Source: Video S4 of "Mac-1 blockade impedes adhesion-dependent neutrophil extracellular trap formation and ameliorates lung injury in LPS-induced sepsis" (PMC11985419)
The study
The authors ask how contact between neutrophils and endothelial cells, and the adhesion molecules involved, bear on the release of neutrophil extracellular traps (NETs, extracellular DNA meshworks) in sepsis.

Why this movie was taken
It belongs to a simplified model in which the endothelial layer is replaced by glass coated with ICAM-1, an endothelial adhesion molecule. Human blood neutrophils were left to settle for 30 min, non-adherent cells were removed, and lipoteichoic acid (LTA, a TLR2 activator standing in for Gram-positive bacteria; 4 µg/mL in the methods) was added. Single panel: apparent bright-field view (olive) overlaid with Hoechst 33342 (blue, nuclei) and Sytox green (green, membrane-impermeable DNA dye, used to label extracellular DNA). Recorded every 5 min for 4 h; the file has more frames than time points, so some are repeated or blended. No clock. Scale bar 50 µm.

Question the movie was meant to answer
How do the adherent neutrophils and their DNA signals behave over 4 h with LTA?

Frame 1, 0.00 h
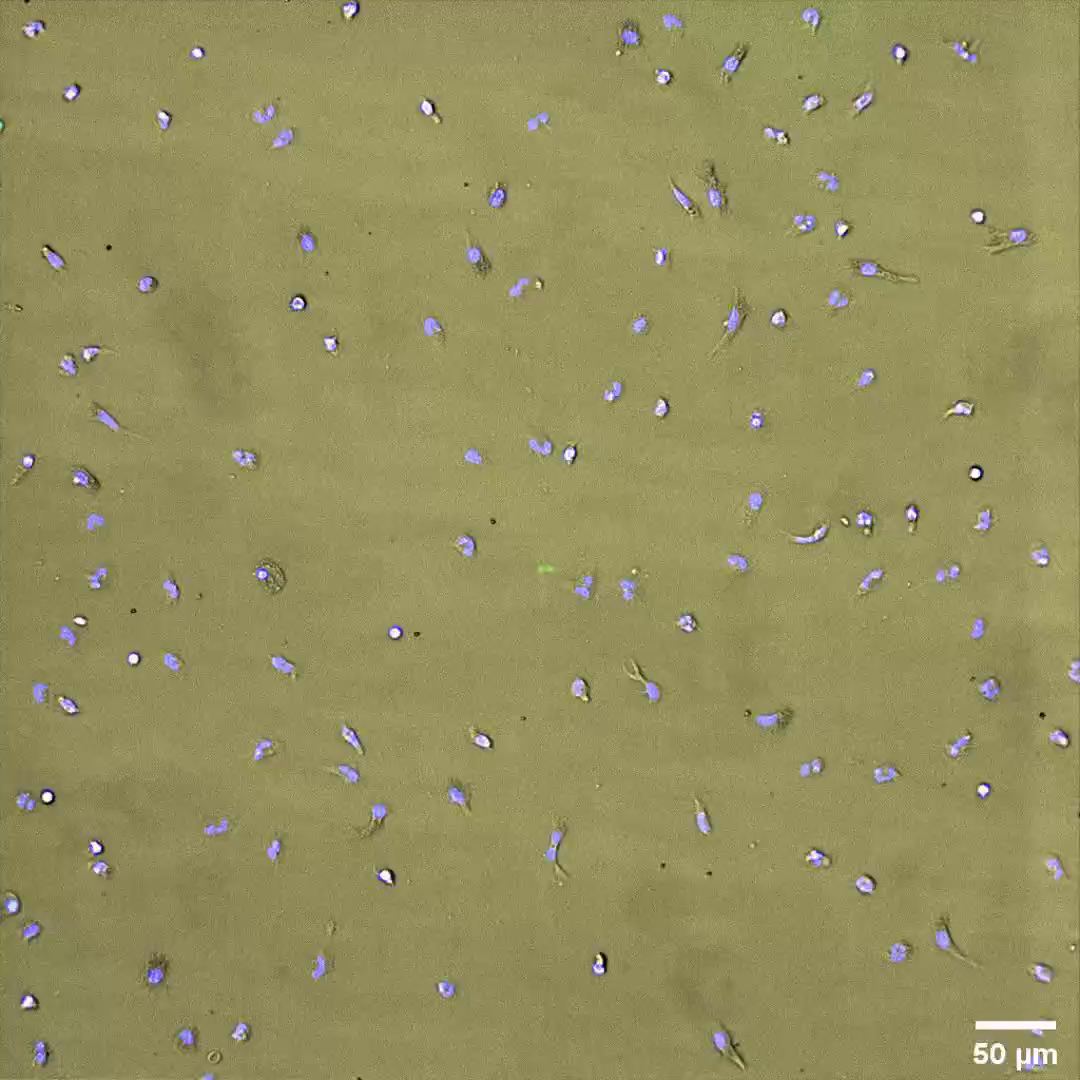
The neutrophils are alive, attached and already partly activated by the surface before LTA has had time to act. Neutrophils hold ICAM-1 through the β2 integrins LFA-1 and Mac-1. Engaged integrins link to actin and signal inward, so cells spread, polarise and crawl. Here the cells are in mixed states: many are flattened or elongated with ruffled fronts or long trailing processes, probably uropods and retraction fibres, while others remain round and refractile, so are probably weakly spread. Because they had 30 min to settle, this shape most likely reflects adhesion rather than LTA.

Hoechst crosses intact membranes and marks every nucleus; most are compact, and several show the separate lobes of a mature neutrophil, so chromatin is still condensed. Sytox is excluded by intact membranes and is nearly absent, apart from a small smear mid-field and a spot at the edge, probably from cells damaged earlier.

The experiment asks whether TLR2 signalling from LTA, added to integrin adhesion, drives these cells to NETs. In other work, NET-forming nuclei lose their lobes, swell and release chromatin as the membrane fails. Sytox alone would also mark necrotic or late apoptotic cells, so diffuse or stringy DNA spreading beyond the cell would be the stronger evidence.

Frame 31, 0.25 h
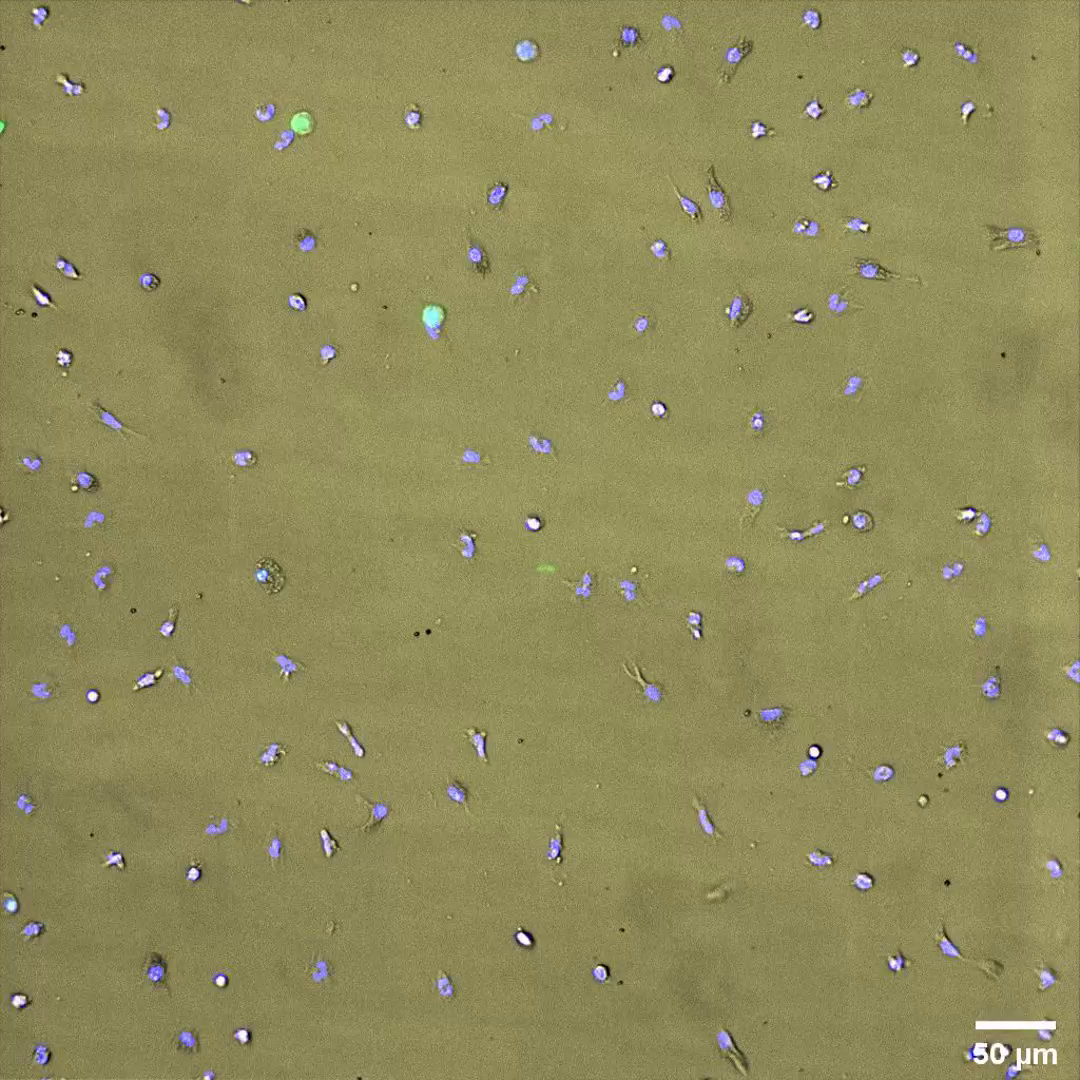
The attached neutrophils are crawling and reshaping, with no sign yet of a general move to NETs. Several refractile cells have shifted by a cell length or more, while many well-spread cells hold their place. One long cell has pulled in its processes and spread more compactly, as expected when integrin bonds and actin turn over. Most nuclei remain compact or lobed and exclude Sytox.

Most of the new DNA signal comes from a few swollen, round bodies, about 15 µm across, with diffuse staining. Two appear suddenly by 0.08 h on bare ICAM-1, one Sytox-bright and one mainly Hoechst-stained. A third, positive for both dyes, appears by 0.16 h against a neutrophil whose own compact nucleus is still visible beside it. These three are therefore probably dying cells that settled from the fluid, not adherent cells converting in place. Their swollen DNA could be early NET-like decondensation or necrosis, but no strands spread from them.

Two cells present from the start also let in a little Sytox, both while their nuclei are still compact: a round cell at the lower-left edge and a flat, granular cell on the left. Membrane failure before nuclear swelling fits necrosis or prior damage better than NET formation. Minutes after LTA, its role cannot be judged.

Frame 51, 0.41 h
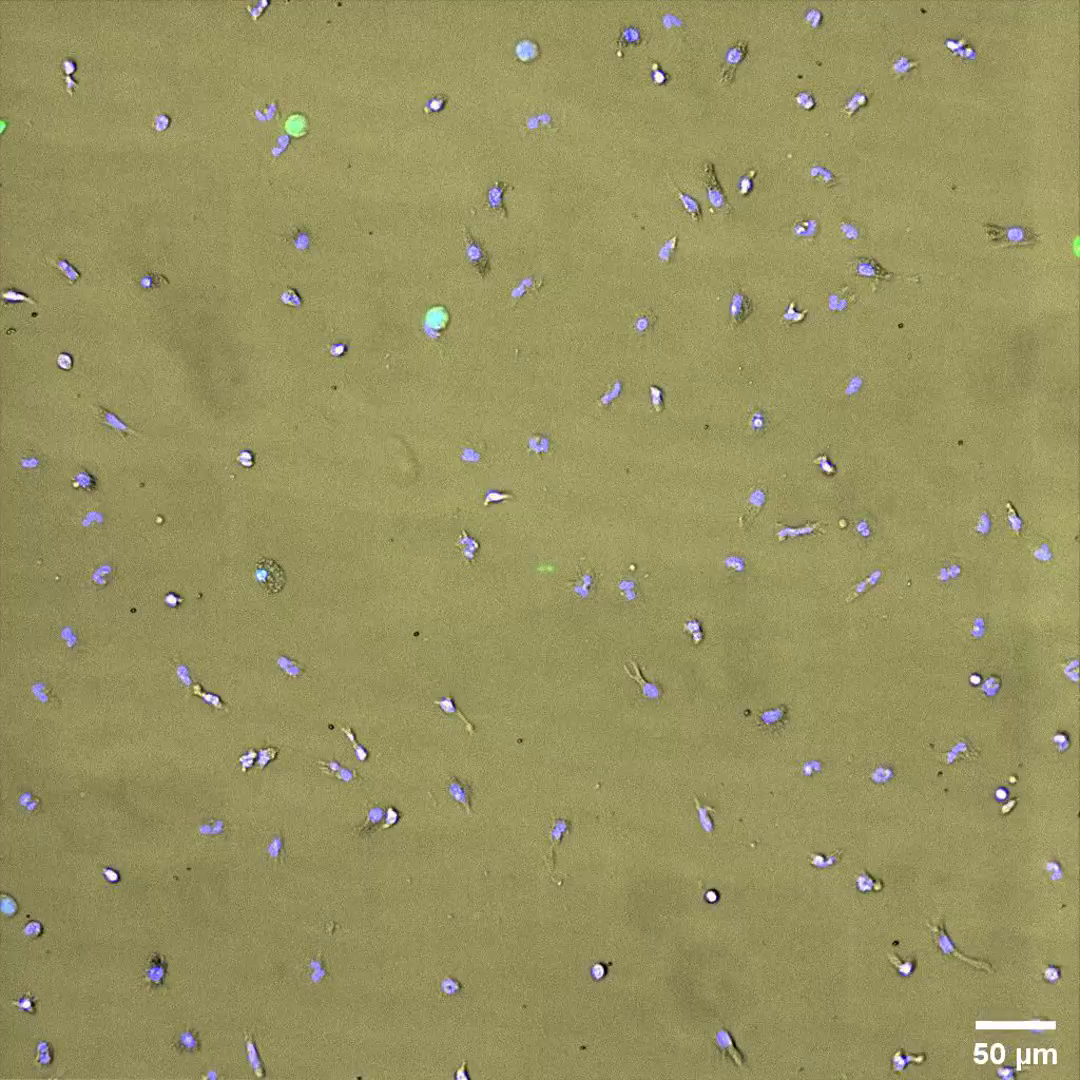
The adherent neutrophils are still mainly crawling and spreading; nothing shows them moving toward NETs together. Two refractile cells close together round up, then flatten in place and expose Sytox-negative lobed nuclei, and another round cell pushes out a ruffle to one side. This supports reading refractile cells as weakly spread: they can grip ICAM-1 more broadly, probably as more β2 integrins bind and actin pushes the front outward. One refractile cell probably crawled about 35 µm in 10 min, while the broadly spread cells barely moved, as if held by more bonds. LTA is not needed for such movement: in the study's unstimulated recording on ICAM-1, neutrophils shift between samples at least as often.

One cell does change its DNA. The round cell at the lower-left edge, already slightly Sytox-positive, loses its compact nucleus by about 0.33 h, and dim staining for both dyes fills its body. Because dye entered first, this is probably chromatin swelling in a dying cell, not the usual NET order.

The swollen bodies stay round and release no strands. One still overlaps a neutrophil nucleus that remains compact, and another shifts a few micrometres, so it is loosely held; both fit dead or dying cells from the fluid. A Sytox-bright object at the right edge, glimpsed at 0.08 h and then gone, is back by 0.33 h, too cut off to tell its origin.

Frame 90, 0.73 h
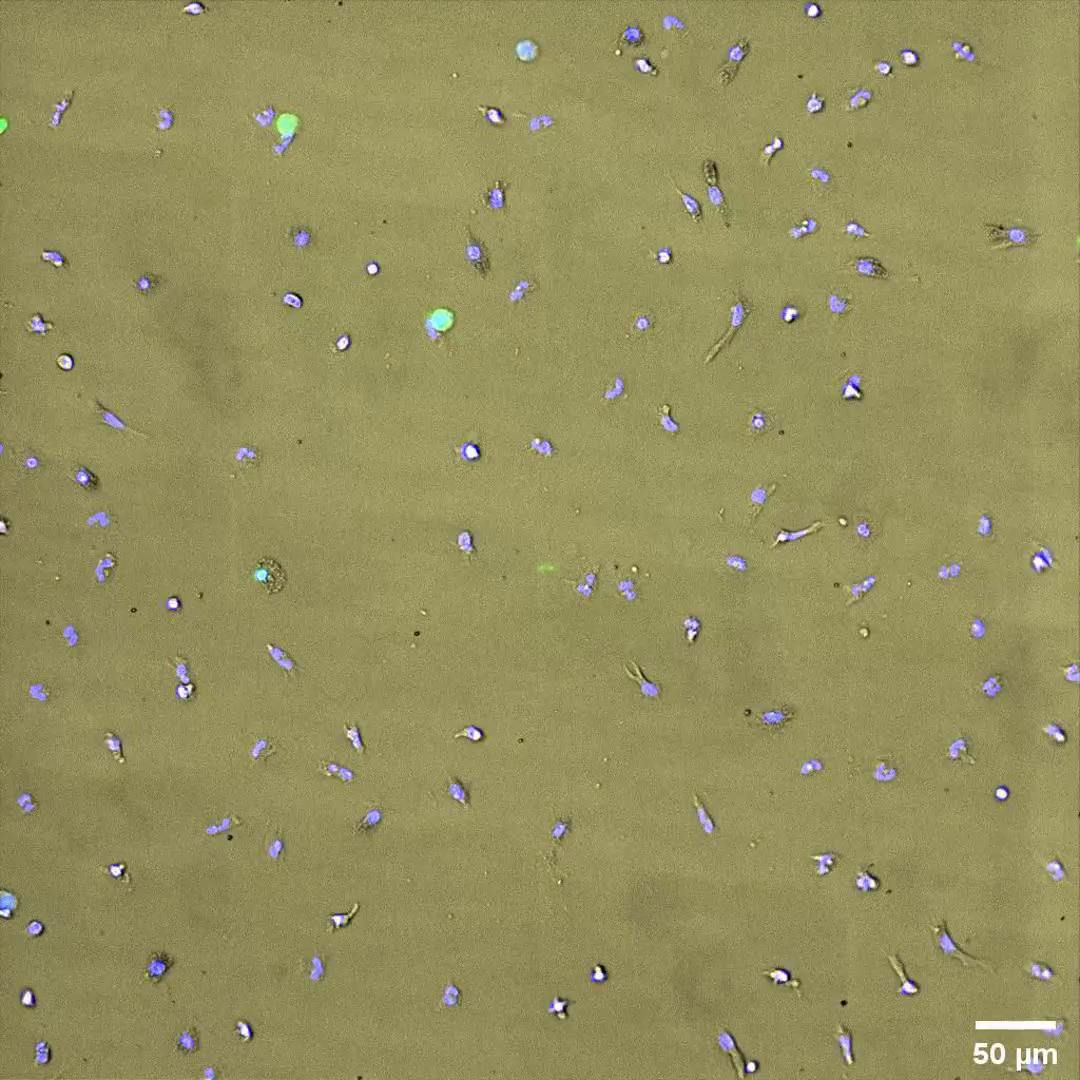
The neutrophils remain divided between crawlers and anchored cells, and the switch between weakly and broadly spread is proving reversible. Roughly six in ten nuclei stay within 3 µm from one sample to the next. One refractile neutrophil crawls about 50 µm, roughly 3 µm/min, then stops against a flat neighbour; another also ends up on or against a spread cell. Other close pairs separate, so this is contact rather than lasting clustering. One cell flattens, while another gives up its spread shape and rounds up. A well-anchored cell keeps its nucleus nearly in place yet extends a process about 30 µm long, probably by actin-driven protrusion against firm β2 integrin bonds rather than by crawling away from its tail.

Most nuclei remain compact and exclude Sytox. The flat, granular cell's small nucleus now looks more Sytox-positive: its membrane is probably failing without nuclear swelling, which fits necrosis or late apoptosis better than NETs. The swollen bodies shift a few micrometres beside neutrophils, perhaps nudged by them, but release no strands. LTA has therefore produced no visible NET wave yet.

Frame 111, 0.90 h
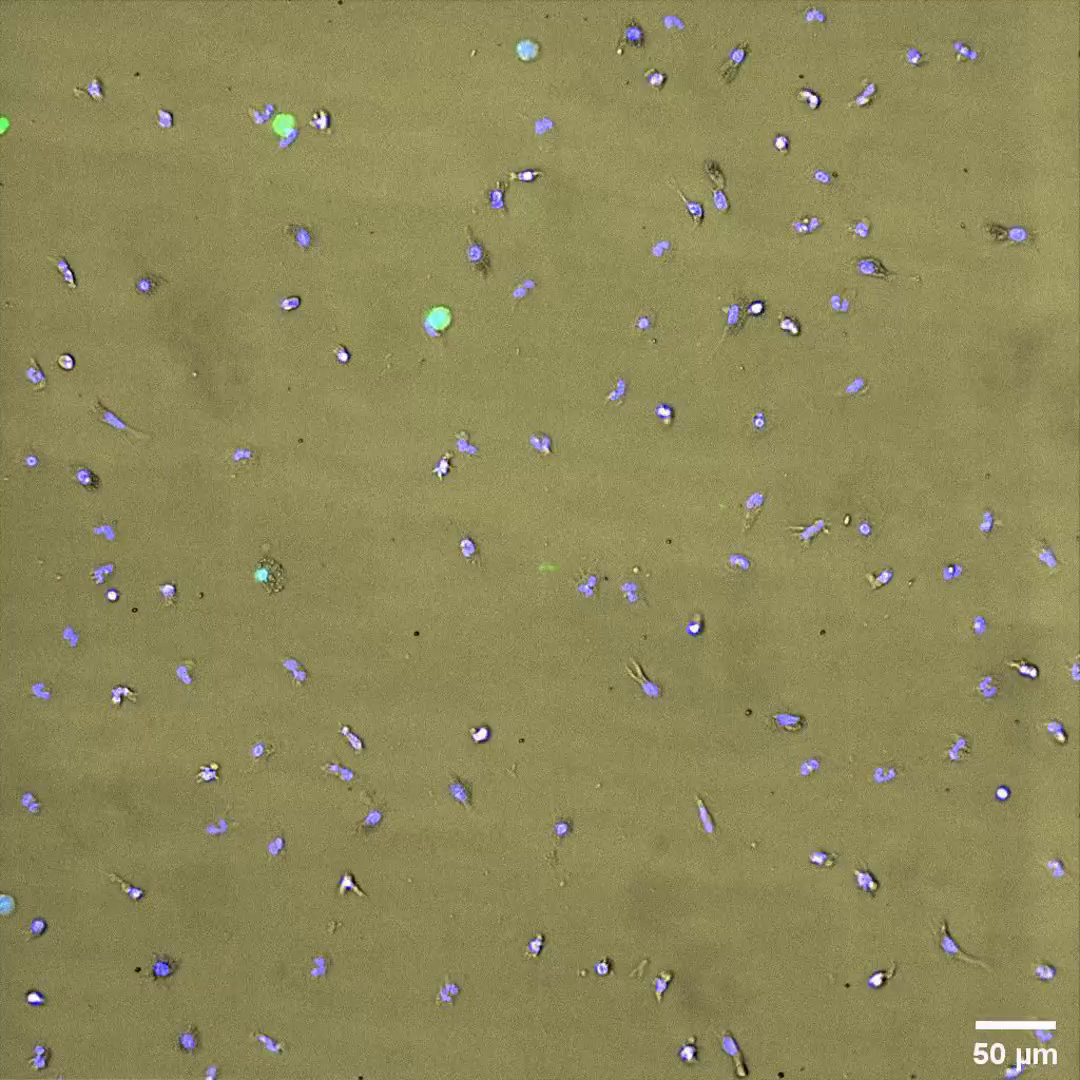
The adherent neutrophils are still remodelling and crawling rather than making NETs, and their contacts prove brief. A refractile neutrophil lying against or over a flat neighbour slides off by about 30 µm, leaving that cell's lobed, Sytox-negative nucleus in place. It then meets another refractile cell, stays against it for at least one sampling interval, and separates again. A similar pair comes apart elsewhere, so some apparent "flattening in place" at 0.41 h may instead have been an overlying cell leaving.

The anchored cell withdraws most of its 30 µm process while its nucleus hardly moves, probably through actomyosin contraction and release of distal integrin bonds. Another neutrophil probably crawls in at about 7 µm/min, passes the brightest Sytox-positive body and moves on, with no sign of engulfing it.

The swollen bodies remain round and release no strands, and the granular cell's Sytox signal stays confined to its small nucleus. Nearly an hour into the recording, LTA plus ICAM-1 has not produced widespread DNA release here.

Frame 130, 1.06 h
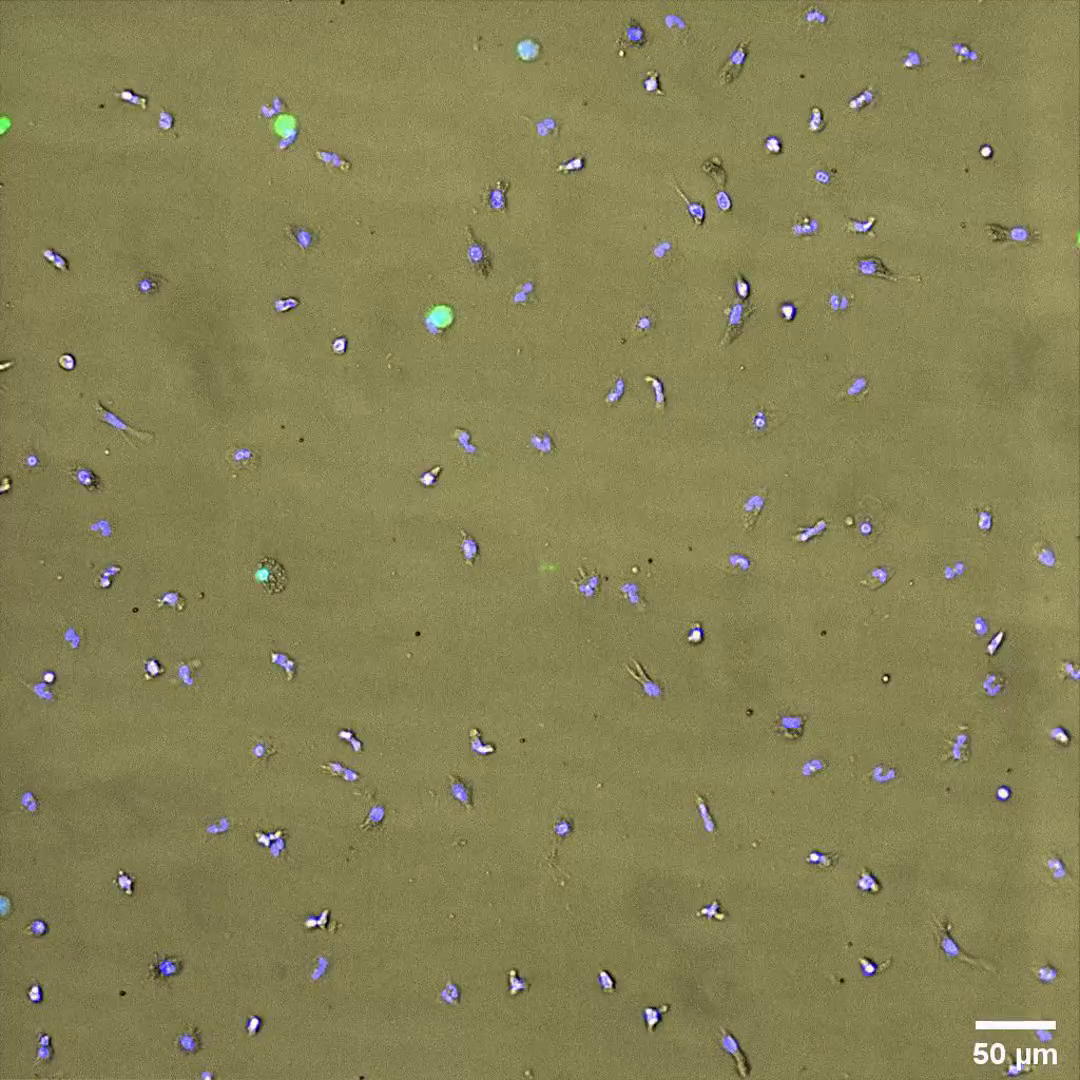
The neutrophils are still sorting into fast migrants and anchored cells, with no visible shift toward NETs. Several refractile cells move 15 to 30 µm in one sampling step: one leaves the brightest Sytox-positive body and elongates, another leaves its flat neighbour, and a third stays in contact with a flat cell but shifts toward that cell's end. Another probably travels about 50 µm to meet a spread cell, a pace near 10 µm/min if the match is right. Such speed fits small adhesions that form and release quickly, while broadly spread cells keep their nuclei almost in place, probably held by more β2 integrin bonds.

One anchored cell now has a wide, thin skirt around a small, Sytox-negative nucleus, probably actin-driven spreading rather than membrane failure. New round refractile cells, including one on bare ICAM-1, may be late settlers or untracked migrants.

The swollen bodies and granular cell release no strands. A sliver of Sytox returns at the right edge, where a bright object came and went earlier; it is probably one loosely held body just outside the field.

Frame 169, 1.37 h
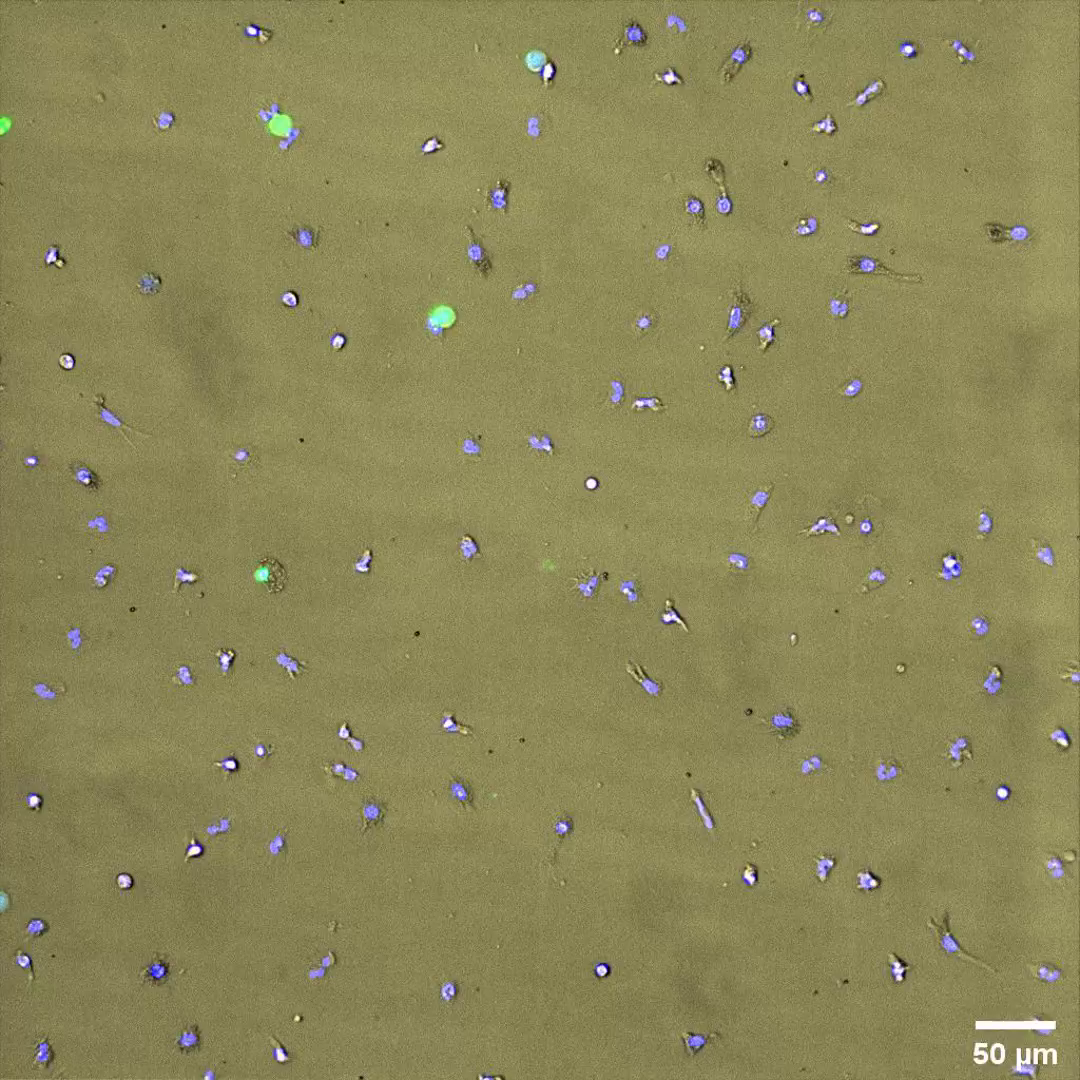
One firmly adherent neutrophil now loosens its DNA while still excluding Sytox, the first change in this field with the order expected of NET formation. On the left side, a spread cell with a compact nucleus becomes rounder and granular at about 1.25 h, and its Hoechst-stained area nearly doubles within one sampling step before turning dim and diffuse across much of the cell. Chromatin decondensation inside the cell probably explains this, but early lytic death could look similar. Sytox is not clearly bright there and no DNA extends beyond the cell, so membrane failure and NET release are not shown.

The other neutrophils mostly keep compact, Sytox-negative nuclei, and some keep crawling. One leaves a flat neighbour, travels roughly 40 µm, then lingers around another spread cell; a second crosses open ICAM-1 and leaves small fragments behind, probably torn from its adhesive rear. Another rounds up in place. The mainly Hoechst-stained body, which has been slowly gaining Sytox as its membrane grows leakier, shifts about 8 µm as a refractile neutrophil arrives, supporting loose attachment and movement by neighbours.

